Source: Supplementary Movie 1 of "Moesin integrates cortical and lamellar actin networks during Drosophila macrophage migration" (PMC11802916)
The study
The authors film macrophages (hemocytes) dispersing inside living Drosophila embryos and study how their actin is organised and how the actin-membrane linker Moesin contributes. These cells have a broad flat lamella and a more rounded cell body.

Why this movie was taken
It is part of the basic description of actin movement in a hemocyte without Moesin mutation (w; Sn-Gal4, UAS-LifeActGFP; embryos are stage 15 unless stated otherwise). Single panel. Grey, labelled "Actin": LifeAct-GFP, which marks actin filaments. Green grid: a computed overlay, not a stain. Actin motion was measured by particle image velocimetry, and the accumulated deformation was applied to the vertices of an initially regular grid, so changes in the shape and spacing of the squares report how the network is deformed. Ten frames; the printed clock runs from 00:00 to 00:45, read as min:s, which fits the 5 s interval given for lamellar actin imaging. Scale bar 10 µm.

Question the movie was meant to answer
How does the actin network deform over time in different parts of the cell, and is the deformation uniform?

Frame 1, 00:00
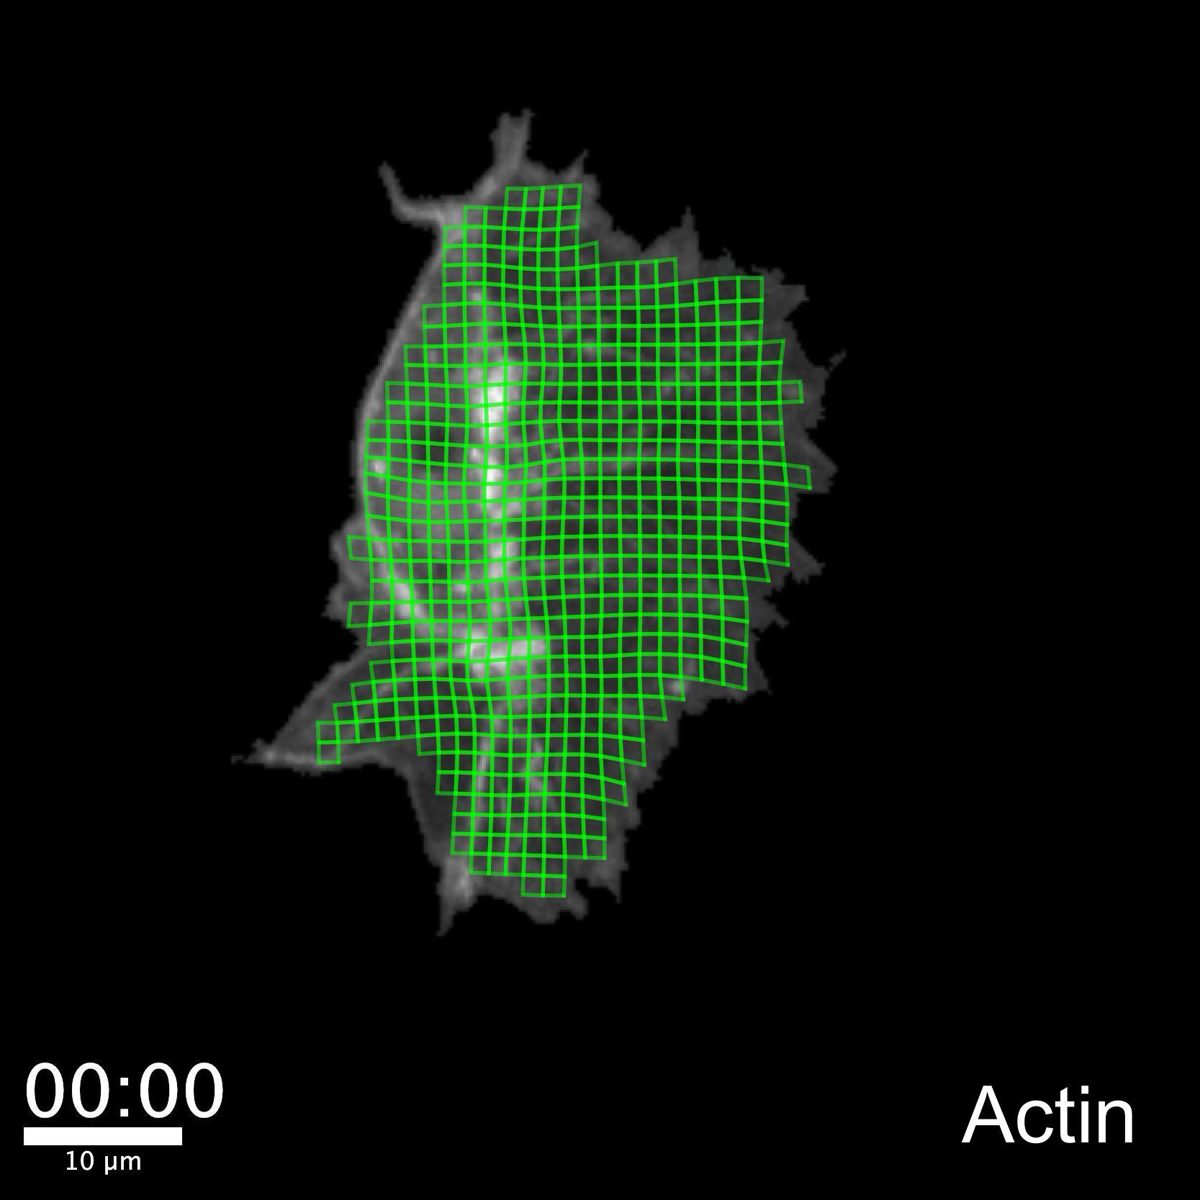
This hemocyte is a migrating macrophage whose actin does two jobs: it drives a broad, thin lamella forward, and it forms the contractile cortex around a rounded cell body. In hemocytes and other lamellar cells, filaments assemble mainly at the leading edge, are drawn inward by myosin II contraction and the pushback of the membrane, and are taken apart near the cell body, so the network flows rearward even when the edge stays put. Moesin, which ties cortical actin to the membrane, is intact here, making this the reference behaviour. The grid will test whether neighbouring pieces of network move together, or are compressed, stretched or sheared differently by region.

The cell is already strongly polarised. Its lamella fans out about 20 µm to a margin studded with short spikes, probably filopodia or bundle tips, and its LifeAct signal is dim and fairly even, as expected of a thin meshwork. Opposite, a smooth, actin-rich edge bounds what is probably the cell body, and a dense actin band runs along the junction with the lamella, where inward-moving network could gather. Grid squares, roughly 1.2 µm wide, are still nearly regular; their slight bends, mostly near the band and margins, suggest that a first displacement is already included, so little deformation has accumulated.

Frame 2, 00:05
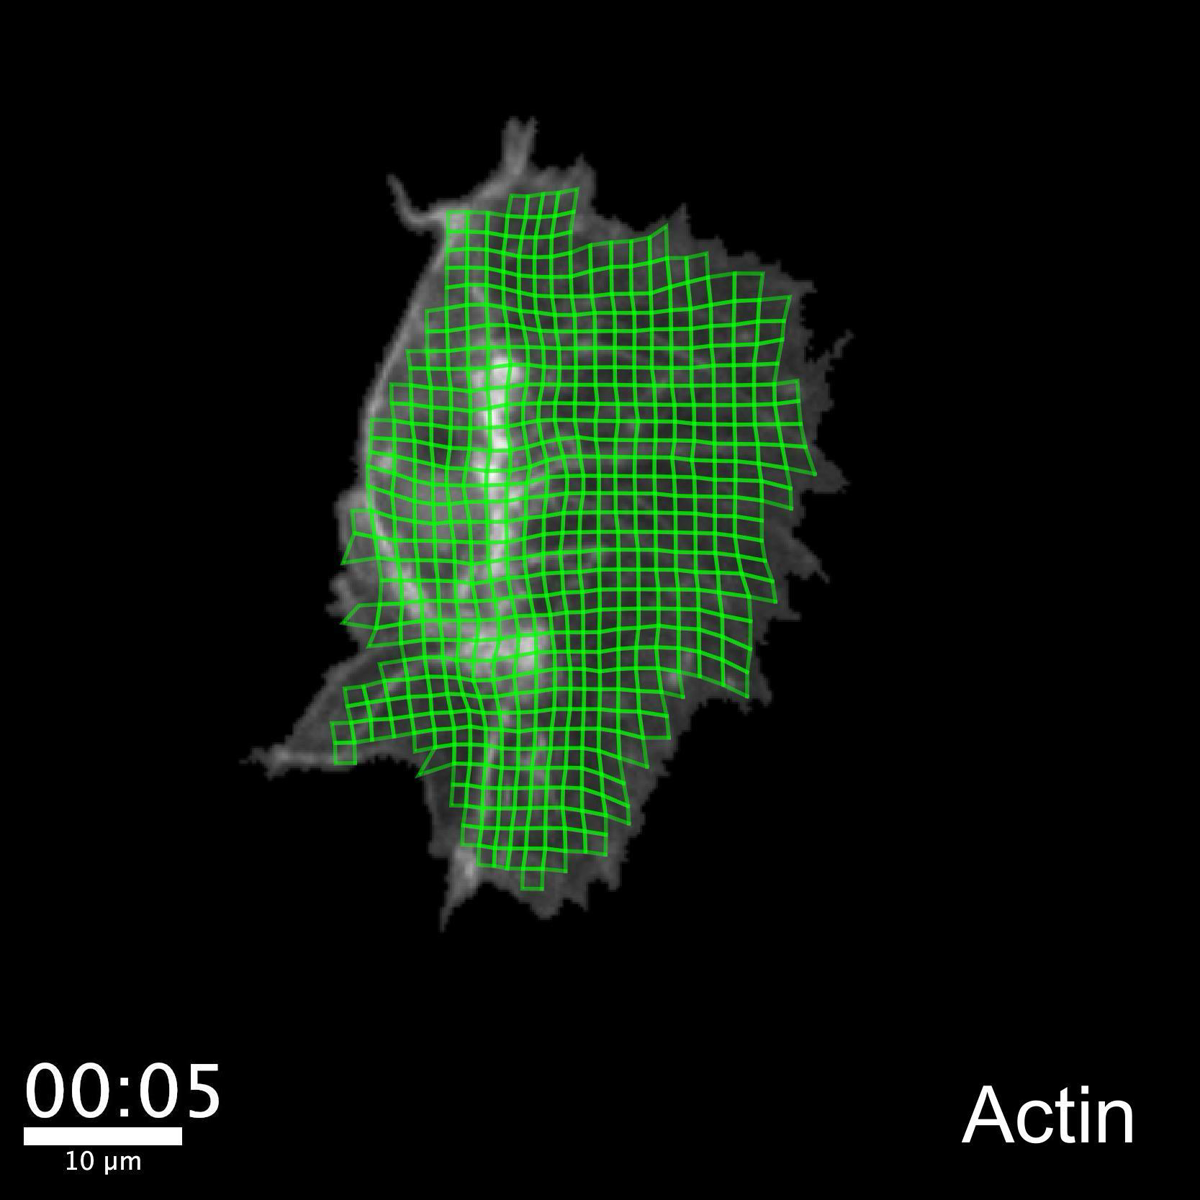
The actin network is beginning to converge where lamella meets cell body, and both sides supply the movement. Tracked lamellar actin moves rearward by about 0.3 µm, or 3–4 µm/min, close to the mean flow reported for freely moving hemocytes (3.2 ± 1.8 µm/min, PMC4398973). The dense band and cell body move forward by 0.2–0.3 µm. Squares just ahead of the band therefore lose up to about a tenth of their area, and more at the junction's upper end, against roughly 5% in mid-lamella and cell body.

Myosin II is not labelled here, but probably helps draw the network in. Mid-lamellar squares keep a nearly regular shape, so neighbouring actin there moves largely together. Several squares at the spiky margin are stretched or skewed, probably because older network is pulled inward while assembly replaces it, although tracking is least certain there.

Meanwhile the lamellar margin advances by up to about 1 µm, mostly along its upper side, and the lower rear projection draws in slightly.

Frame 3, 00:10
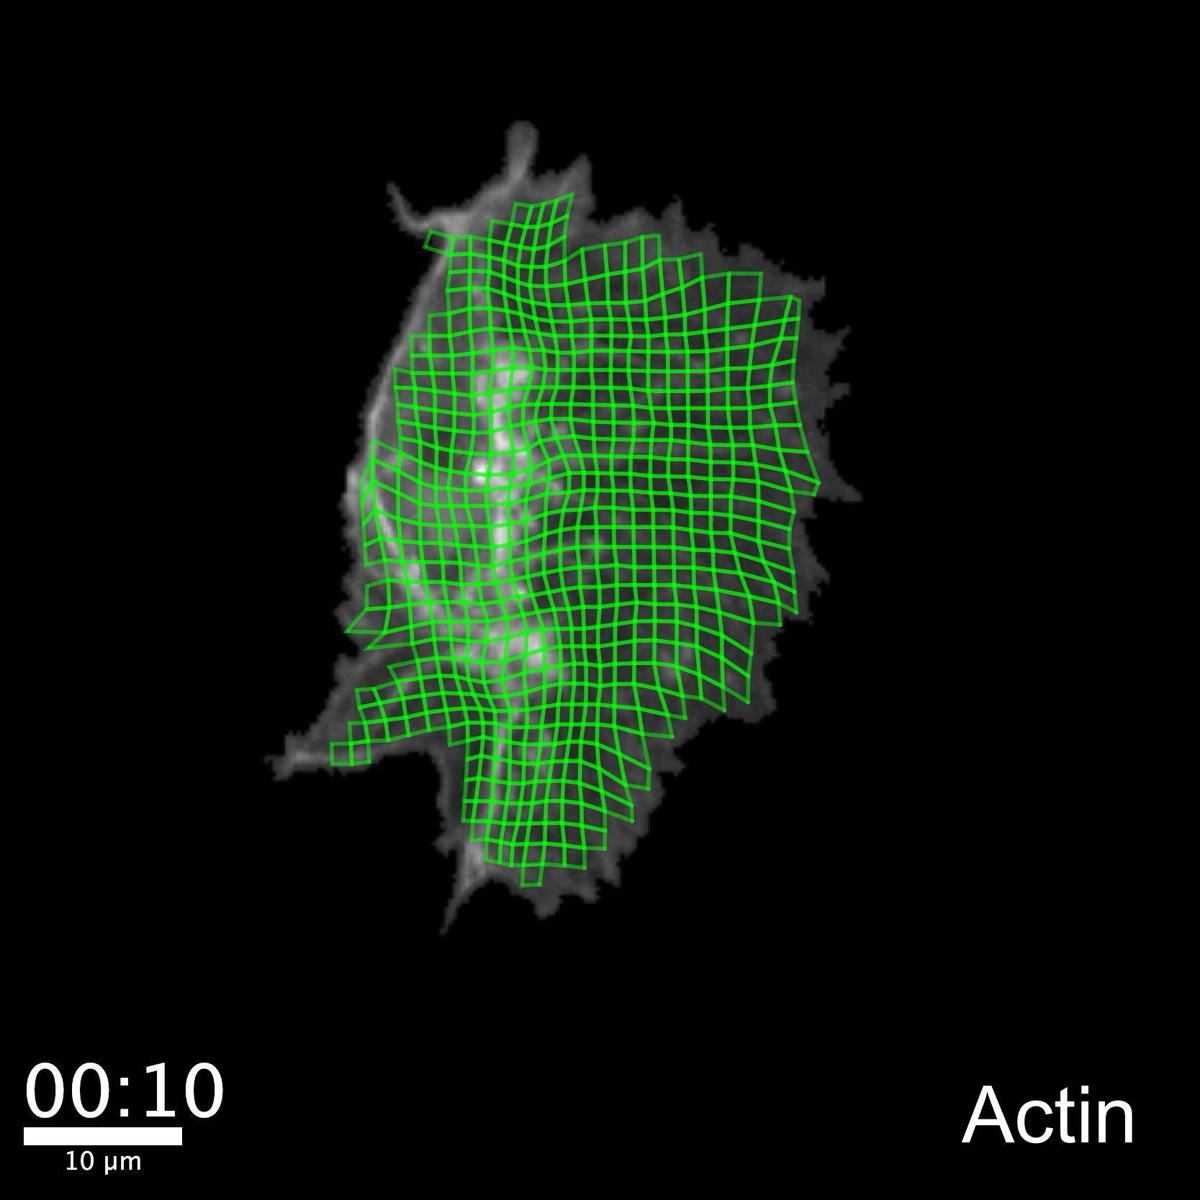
The actin network keeps compressing where lamella meets cell body, because rearward lamellar flow and the forward-moving cell body meet there at similar speeds. Mid-lamellar actin again moves inward by about 0.2 µm, and the dense band and cell body forward by about 0.2–0.4 µm. The band's broader lower patch goes furthest, up to about 0.7 µm, with narrowed, bent squares just ahead.

The lower rear projection withdraws its tip by about 2 µm, while the lower flank of the lamella advances by about 0.7 µm. Pulling in the rear while extending the front fits translocation, probably powered by myosin II behind and polymerisation ahead.

Mid-lamellar squares stay nearly square while shrinking slightly, but those toward the margin are increasingly elongated and skewed. Squares beside the rear edge also tilt and narrow, so the cell body is not moving entirely as a unit, although tracking is less certain at that edge.

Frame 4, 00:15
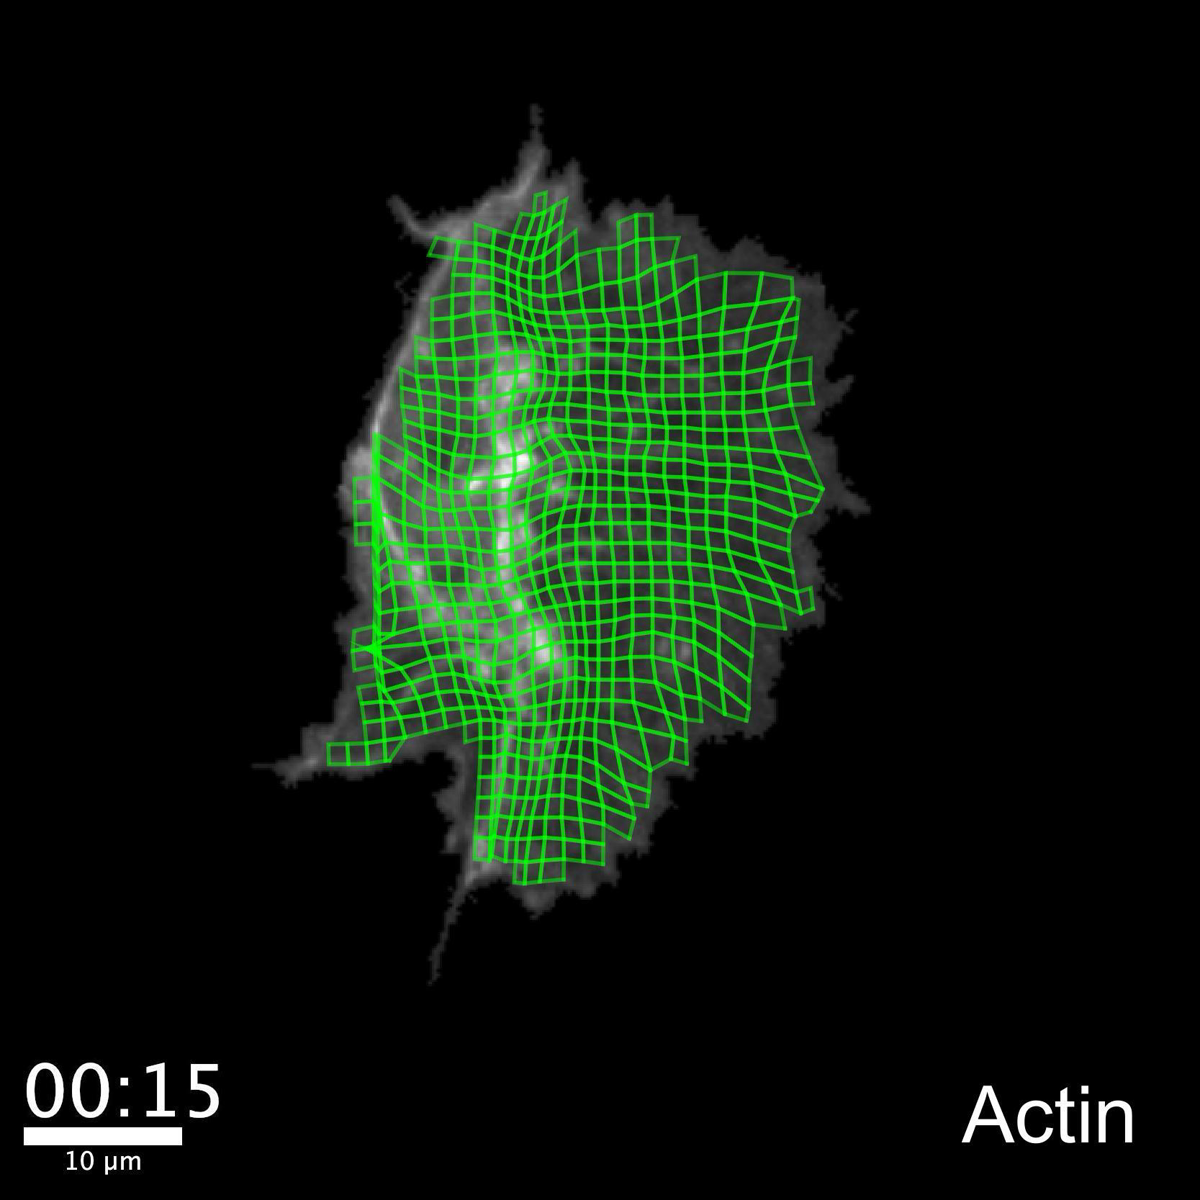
The actin strain is growing in the same pattern: the network converges at the dense band and diverges only in an outermost strip of the lamella. The band shifts forward by a few tenths of a micrometre while lamellar actin flows inward by about 0.3 µm, and the columns ahead of the band's lower patch are now clearly narrower. Mid-lamellar squares keep the most regular shape, but have already lost about 15% of their area. Squares just inside the margin lengthen into skewed strips, as expected if older network is pulled inward while new filaments assemble outside it. The lower flank of the lamella meanwhile advances by a further 0.7 µm or so, against this inward flow, so assembly there must outpace it. Isolated regular squares beyond the strips are probably newly added to the grid and mark recently included network.

At the rear, vertices collapse onto a nearly straight line, with fresh squares outside it, which is probably mostly tracking error.

The cell also lengthens thin processes at both lateral ends, one by about 3 µm. The lower rear projection regains a fine tip about 1 µm long, so its withdrawal is not steady.

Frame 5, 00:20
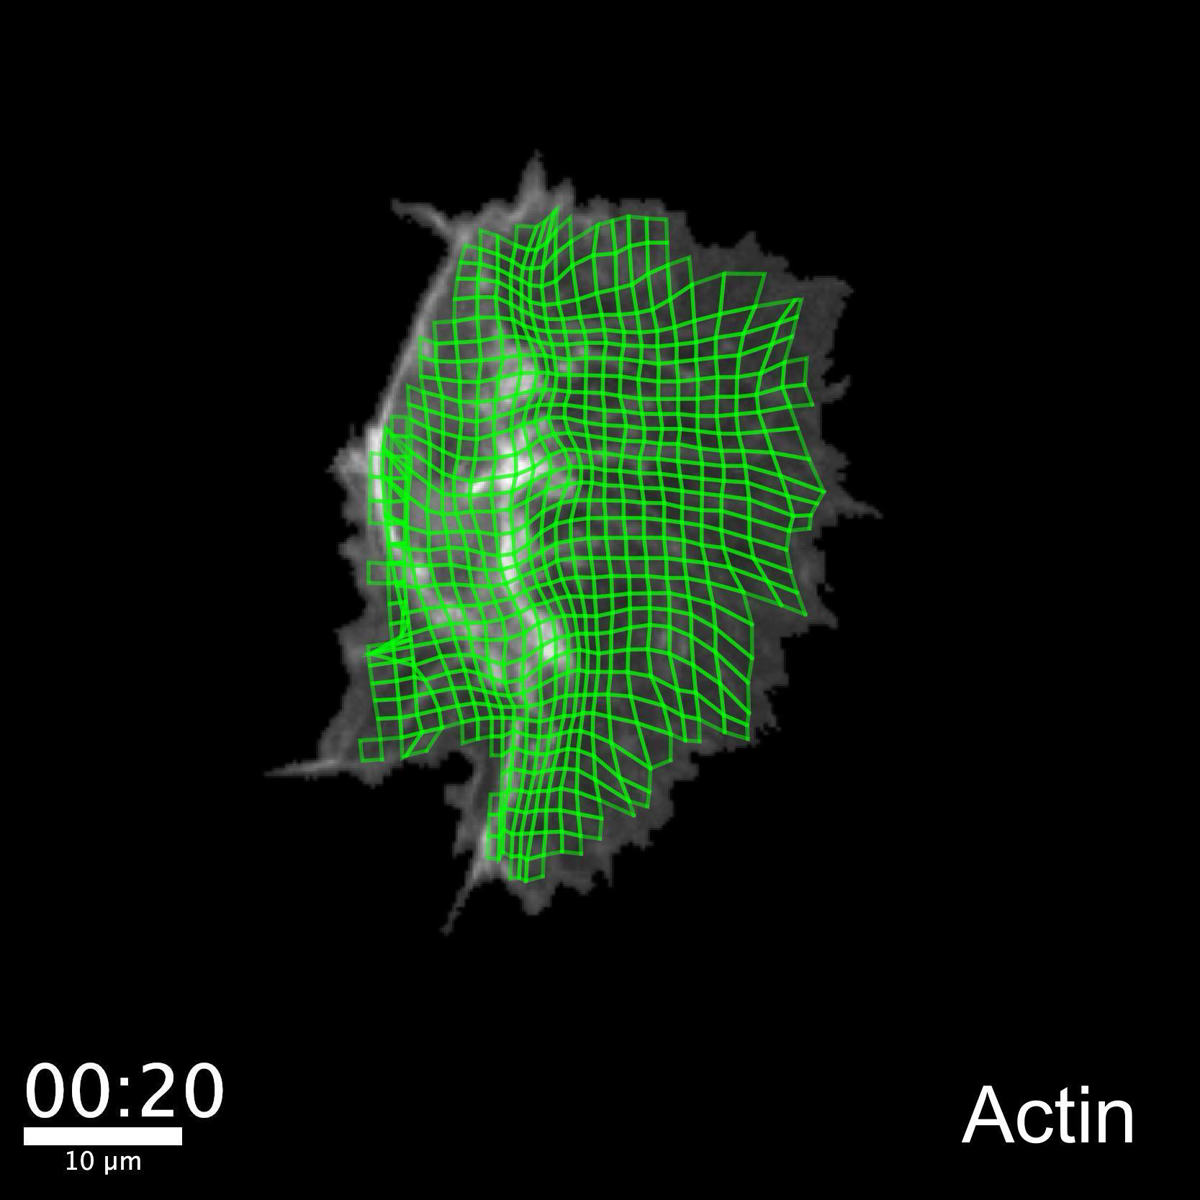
The cell is now pulling its rear and sides inward while its network keeps converging on the dense actin band. Both lateral processes shorten by about 3 µm, so the extension I noted at 00:15 was brief probing. The lower rear projection narrows at its base, and the edge next to it straightens and shifts inward by about half a micrometre. A taut, actin-rich edge like this fits cortical contraction, probably by myosin II, although tension itself is not measured.

The band moves forward by another few tenths of a micrometre, and lamellar actin moves rearward by about 0.3 µm. The crowded columns ahead of the band's lower patch now continue to the cell's lower end, so compression spans much of the lamella-cell body junction. One corner of the lamella advances by about 1.5 µm while the tracked network behind it moves inward, which supports new assembly at the edge.

The rear grid now overlaps itself, which an intact network cannot do; this supports tracking error there, even though the rear really is drawing in.

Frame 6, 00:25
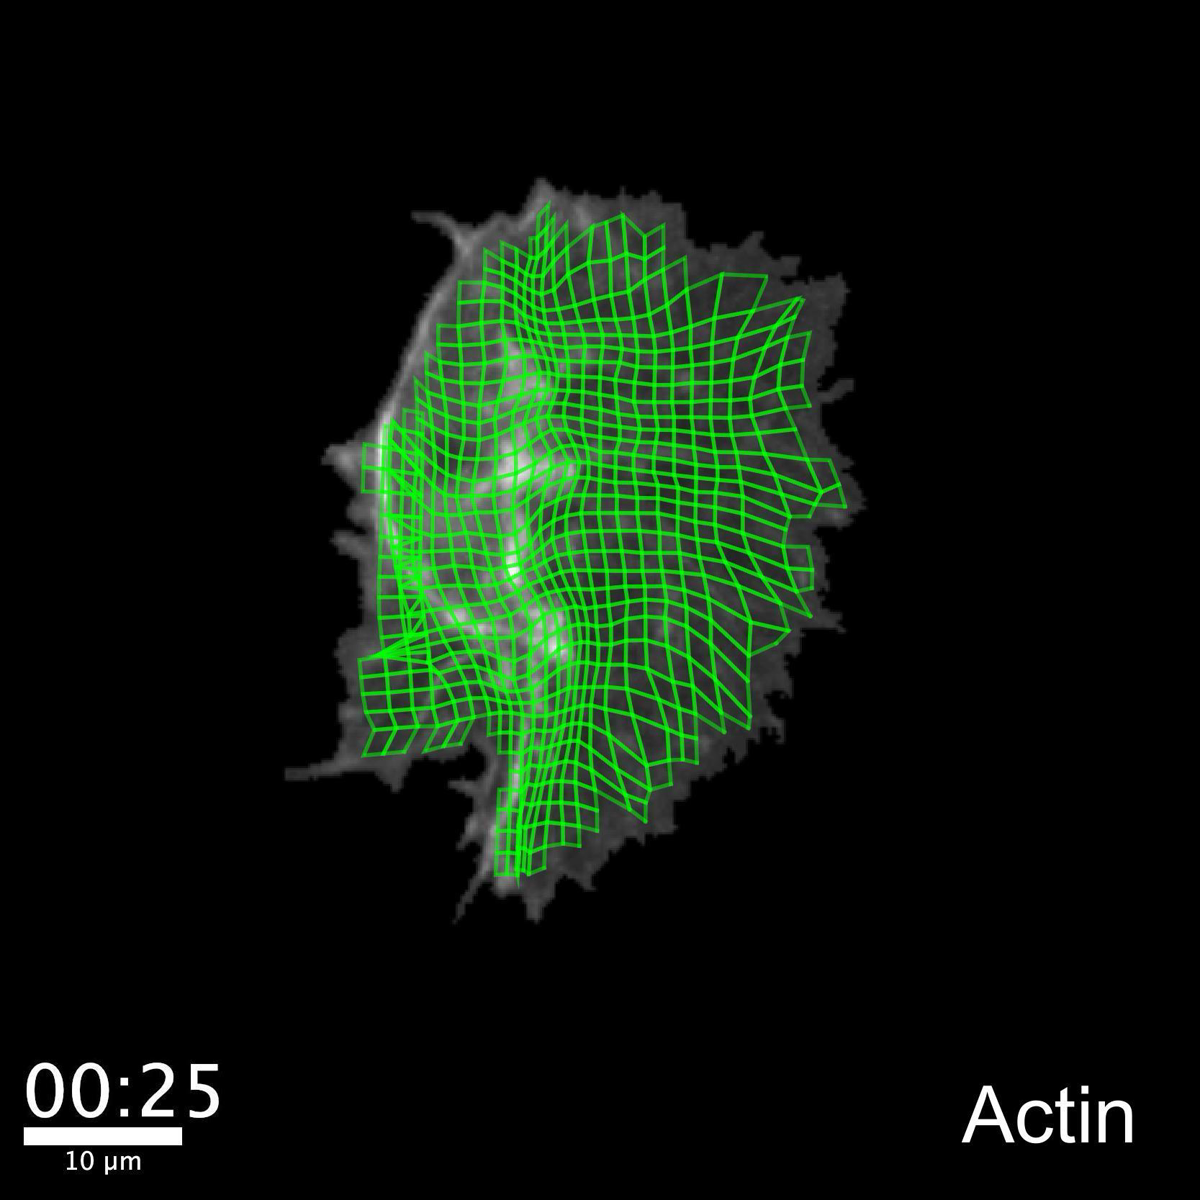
The hemocyte continues to compress actin all along the lamella–cell body junction. Columns ahead of the dense band are now tightly packed at its upper end too, where they narrow into thin strips. The band advances by about 0.2–0.3 µm, while lamellar actin moves inward by 0.3–0.4 µm. This shows convergence from both sides: rearward lamellar flow meeting an advancing cell body. Squares just ahead of the band lose about 12% of their area in these 5 s, roughly twice the mid-lamellar loss.

The outermost few micrometres of lamella show little net area change, so their long, skewed squares mainly record earlier stretch and shear. Tracking is weakest there, and I would treat that strain as less certain than the junctional compression.

Several spikes and both lateral processes shorten by roughly 1–2 µm, yet the lamella advances by up to about 1 µm beside its foremost spike and in places lower down. Branched assembly could be filling in around the spikes, although actin branching is not shown. Thin membrane outside the rear edge also spreads slightly, so the rear is not uniformly retracting.

